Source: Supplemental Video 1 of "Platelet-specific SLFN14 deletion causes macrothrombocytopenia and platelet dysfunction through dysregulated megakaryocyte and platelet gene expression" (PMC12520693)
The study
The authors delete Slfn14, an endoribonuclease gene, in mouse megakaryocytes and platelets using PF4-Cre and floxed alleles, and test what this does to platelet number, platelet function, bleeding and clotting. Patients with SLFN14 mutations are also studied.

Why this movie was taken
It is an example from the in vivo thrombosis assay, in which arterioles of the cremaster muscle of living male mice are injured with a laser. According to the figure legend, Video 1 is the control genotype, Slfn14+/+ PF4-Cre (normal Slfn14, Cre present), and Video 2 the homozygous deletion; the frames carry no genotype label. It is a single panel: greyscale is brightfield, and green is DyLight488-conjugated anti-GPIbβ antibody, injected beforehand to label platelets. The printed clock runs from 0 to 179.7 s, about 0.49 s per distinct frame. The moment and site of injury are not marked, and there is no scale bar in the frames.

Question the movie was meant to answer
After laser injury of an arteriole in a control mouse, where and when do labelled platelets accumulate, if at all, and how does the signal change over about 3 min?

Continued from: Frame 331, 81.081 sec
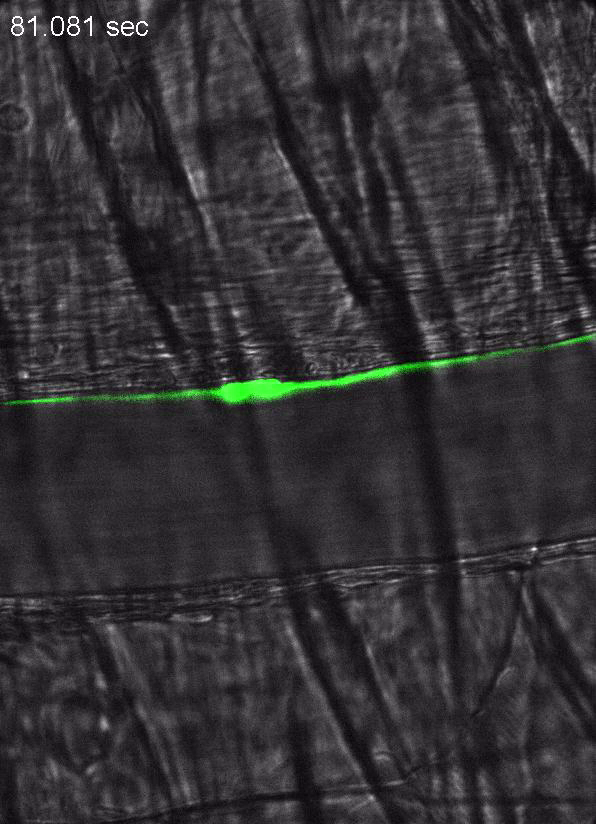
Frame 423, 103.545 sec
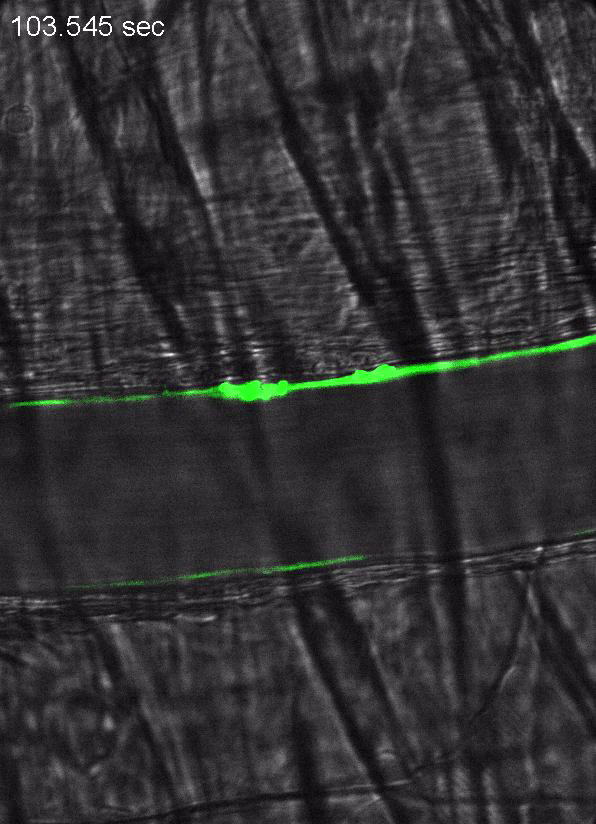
The main thrombus holds at the injury without net growth, and a smaller group of platelets now lingers on the same wall downstream. The main mass thickens slightly at 84.2 s, then remains lobed and about an eighth of the lumen deep, with small gaps and wall-side projections visible again. Its surface is therefore still exchanging or rearranging platelets.

From about 87 s, platelets are present on nearly the same stretch downstream of the mass throughout, filling out into a lobed cluster by 100 to 103.5 s. This far outlasts the earlier, quickly cleared bands, so some shed or passing platelets probably adhere more firmly there, although the lobes keep changing and single platelets may turn over. The cluster bulges toward the wall rather than into the blood, where drag should be lower.

The spot ahead of the foot reappears near its old position, so its absence in the last note may have been masking or focus rather than detachment. The opposite wall still shows only shifting streaks, and the lumen remains open.

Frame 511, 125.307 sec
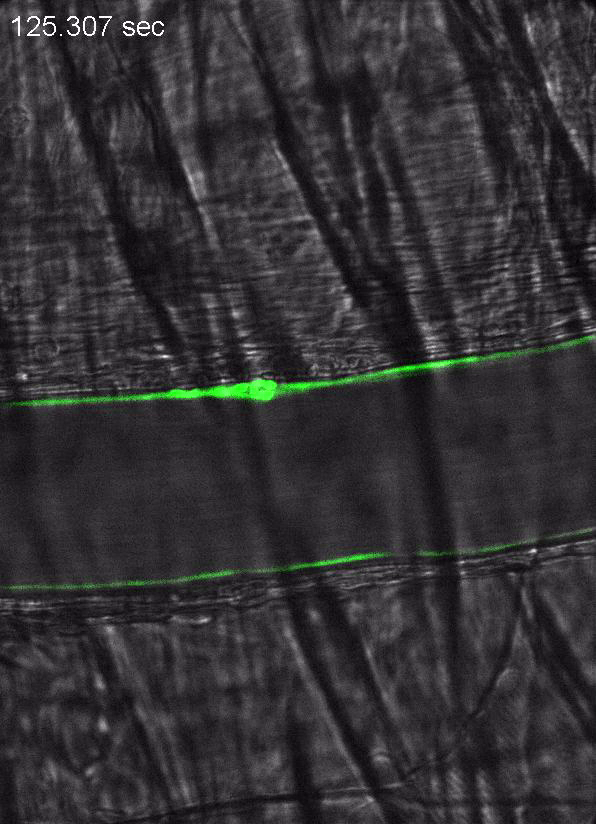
The thrombus loses loosely held platelets but keeps a small anchored remnant at the injury, so it becomes more compact rather than dissolving. The main mass thickens and spreads repeatedly, then by 121.8 s resolves into two rounded clusters. By 125.3 s one blunt cluster remains, about an eighth of the lumen deep, with a low wedge of platelets upstream. Capture therefore continues, without net growth.

The rounded clusters have dim centres. GPIbβ is a surface protein, so these may be small gaps ringed by a few platelets. Swollen procoagulant platelets can also look hollow, but no activation marker tests that here.

The downstream cluster thins by 114.4 s and is gone by 117.9 s, leaving a smooth wall line, so the firmer adhesion suggested in the last note was temporary. By contrast, the spot ahead of the foot recurs in place and finally seems to join the wedge, supporting a persistent adhesive site. The opposite wall's line lengthens without a mound, and the lumen stays open.

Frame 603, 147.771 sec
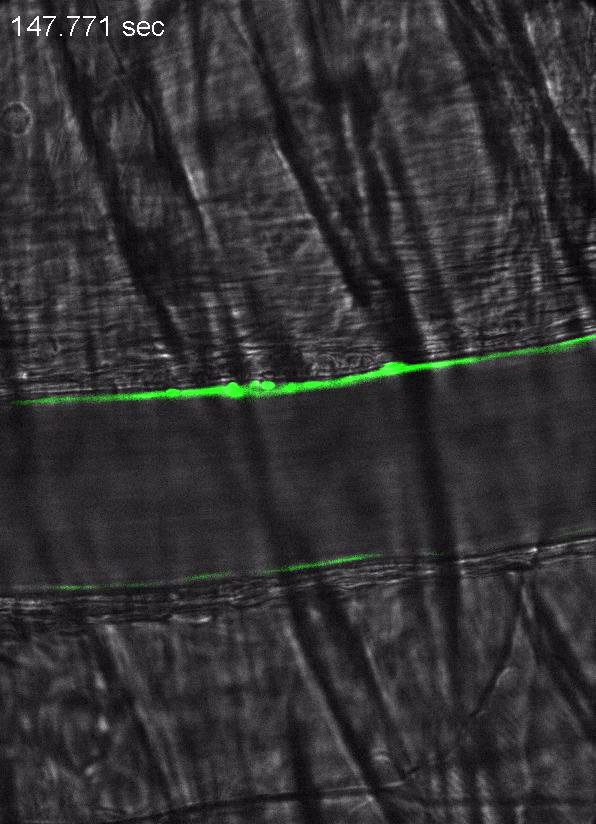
The thrombus is losing more platelets than it holds, so the compact mass of the last note breaks into a low row of separate clusters at the injury. Platelets still reshape it at first, and by 136.5 s a small rounded cluster sits just ahead of a larger one. The larger one then thins and opens gaps, leaving a few small knobs about a twelfth of the lumen deep by 147.8 s. Most lie on the wall side, sheltered from drag, while a smooth platelet stream passes over them. Weakening recruitment or loosening integrin bonds could explain this; neither is measured.

Downstream, platelets touch the same wall at 136.5 s but have cleared about a second later. From 139.3 s a knob forms there and holds its place for at least 8 s, while a larger clump just beyond it lasts under a second at about 145.5 s. Shed or passing platelets probably adhere there, though the earlier downstream cluster did not last. The spot ahead of the foot is visible again, so it did not permanently merge with the wedge. The opposite wall's line only fades and returns, and the lumen stays open.

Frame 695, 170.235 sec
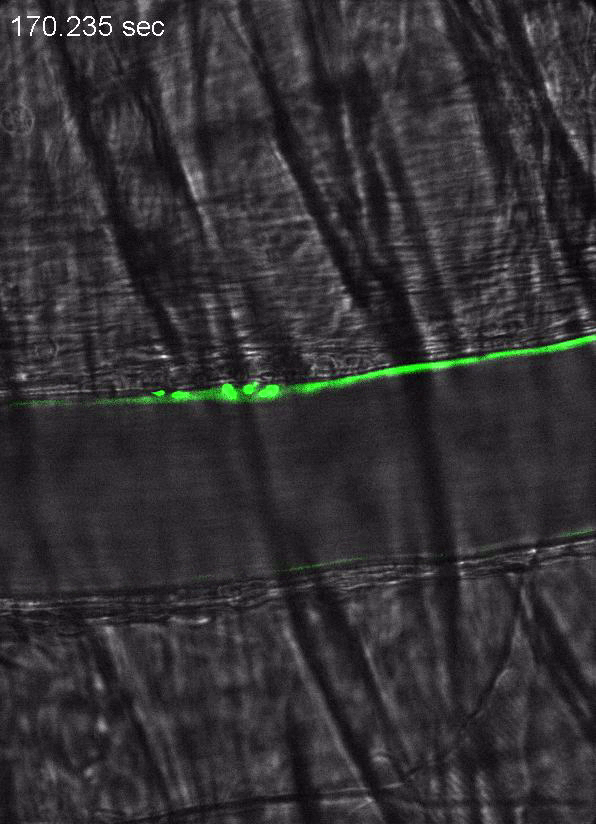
The thrombus has stopped shrinking for now and persists as a row of small platelet clusters at the injury, so the decline in the last note did not continue. The clusters repeatedly merge, open gaps and separate again, but their depth stays near a tenth of the lumen by 170.2 s. Capture and loss are therefore roughly balanced.

Ahead of the foot, where one spot kept recurring, two platelets or tiny clusters are distinct by 162.9 s and stay nearly in place through 170.2 s. At 167.1 s the streaming platelets just upstream and along the opposite wall almost vanish, yet these spots and the main clusters remain bright. That separates attached platelets from marginated ones passing by; matrix contacts and integrins probably hold them.

Downstream, the knob shrinks and is gone by about 153 s. Platelets return to that stretch for about a second near 157.5 s, and a tiny spot appears a little farther along at 159.0 s, but none stays, so adhesion there was again temporary. The arteriole stays open.

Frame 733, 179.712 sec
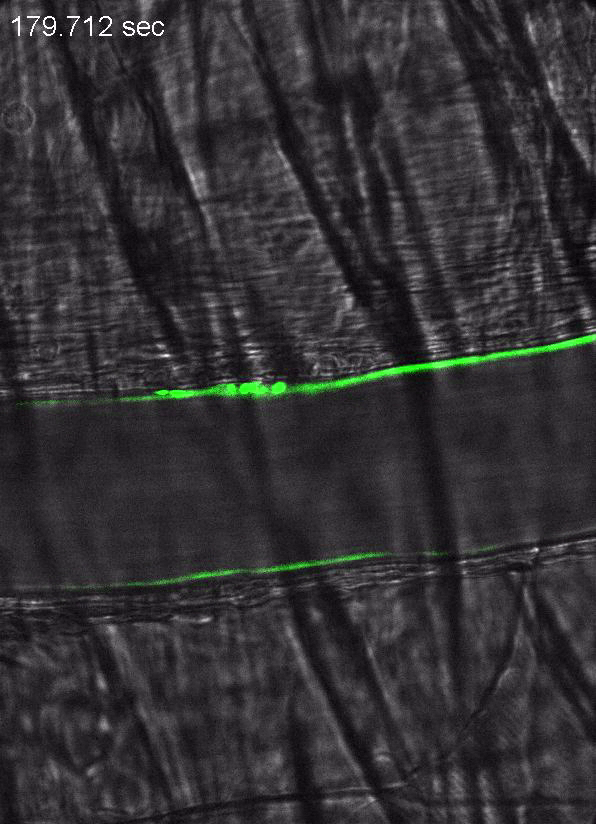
The thrombus ends the recording as a small anchored remnant, still exchanging platelets without regrowing. Clusters at the injury open gaps and merge again, finishing as a compact row under a tenth of the lumen deep. The rearmost cluster may creep downstream by about a third of its width, but the muscle shifts back and forth by a similar amount, so the movement is barely resolved. If real, drag is probably shifting it against its bonds to neighbours or matrix, although platelet turnover could look the same. The two attachments ahead of the foot persist.

At 178.3 s, a diffuse clump lies just downstream and the wall line beyond it thins; by 179.7 s the clump is gone and the line smooth, so this was probably shedding or passing platelets. The opposite wall's line fades and returns without a mound.

Overall, accumulation peaked at about two-fifths of the lumen within 15 s, then mostly receded without occlusion in this plane. Weak outer cohesion over firmer wall attachment fits this course, but one control movie can't show what Slfn14 contributes.

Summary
In this cremaster arteriole, flowing platelets carrying anti-GPIbβ run near both walls, and a local adhesive site captures them. Until 2.457 s there are only thin wall lines. Clusters appear on one wall by 2.808 s, in the same step that the lumen abruptly widens, and the mound reaches about two-fifths of the lumen depth by 13.7 s. Capture is probably started by GPIb tethering and sustained by integrins, thrombin and ADP, none of which is measured here.

From about 15 s, loss exceeds capture. The outer mass leaves in steps, so depth falls below a fifth by 20 s. The thrombus then shrinks unevenly through repeated small cycles of capture and shedding, to about a tenth to an eighth of the lumen by 81–125 s and under a tenth at 179.7 s. Wall-side platelets outlast the outer ones, consistent with a firm base under a loosely bonded shell. Rapid growth, shrinkage and then a stable remnant is also the usual course of non-occlusive thrombi in other work [PMC13004377]. Platelets collect downstream for up to about 30 s and then leave, the opposite wall catches clumps only briefly, and the lumen stays open.

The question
Labelled platelets do accumulate, at one short stretch of one wall. The signal becomes a mound between 2.457 and 3.861 s, peaks in depth around 13.7–14.7 s, drops sharply by 15.1 s and again by 20 s, then declines irregularly to a small row of clusters at 179.7 s. The arteriole is never occluded in this plane.

The movie answers where and when clearly, but amount only partly. The signal saturates and one focal plane misses volume. The injury moment is unmarked; the jolt and widening suggest it fell between 2.457 and 2.808 s, so capture probably began within a fraction of a second. It is one control vessel, so it can't show what Slfn14 does, or how typical this course is.

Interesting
1. The lumen widens by more than a tenth within one 0.35 s step, as the first clusters appear, and stays wider. The paper's second movie shows a smaller step, about 6%, also with its first platelets. This looks too fast for nitric oxide: cGMP in these arterioles peaks roughly 15 s after nitric oxide [PMC13616743]. The laser may act mechanically on the wall, or the imaged plane may shift. Sure of the step, unsure of the cause. Test: log the pulse, fire a sham pulse beside the vessel, and image in depth.

2. New crests repeatedly form upstream, creep downstream and vanish (15–35 s). Outer platelets may slide over a firmer base before bonding. Fairly sure of the pattern, less of sliding, since turnover could look similar. Test: photoconvert or sparsely label platelets, image faster, and block P2Y12.

3. Small attachments recur at the same place just upstream of the foot from about 16 s, with gaps, and two are there at the end, where shed platelets shouldn't arrive. Endothelial damage or von Willebrand factor may extend beyond the main mass. Moderately sure they are adherent; flow direction is inferred. Test: label endothelium, von Willebrand factor and fibrin, and measure flow.

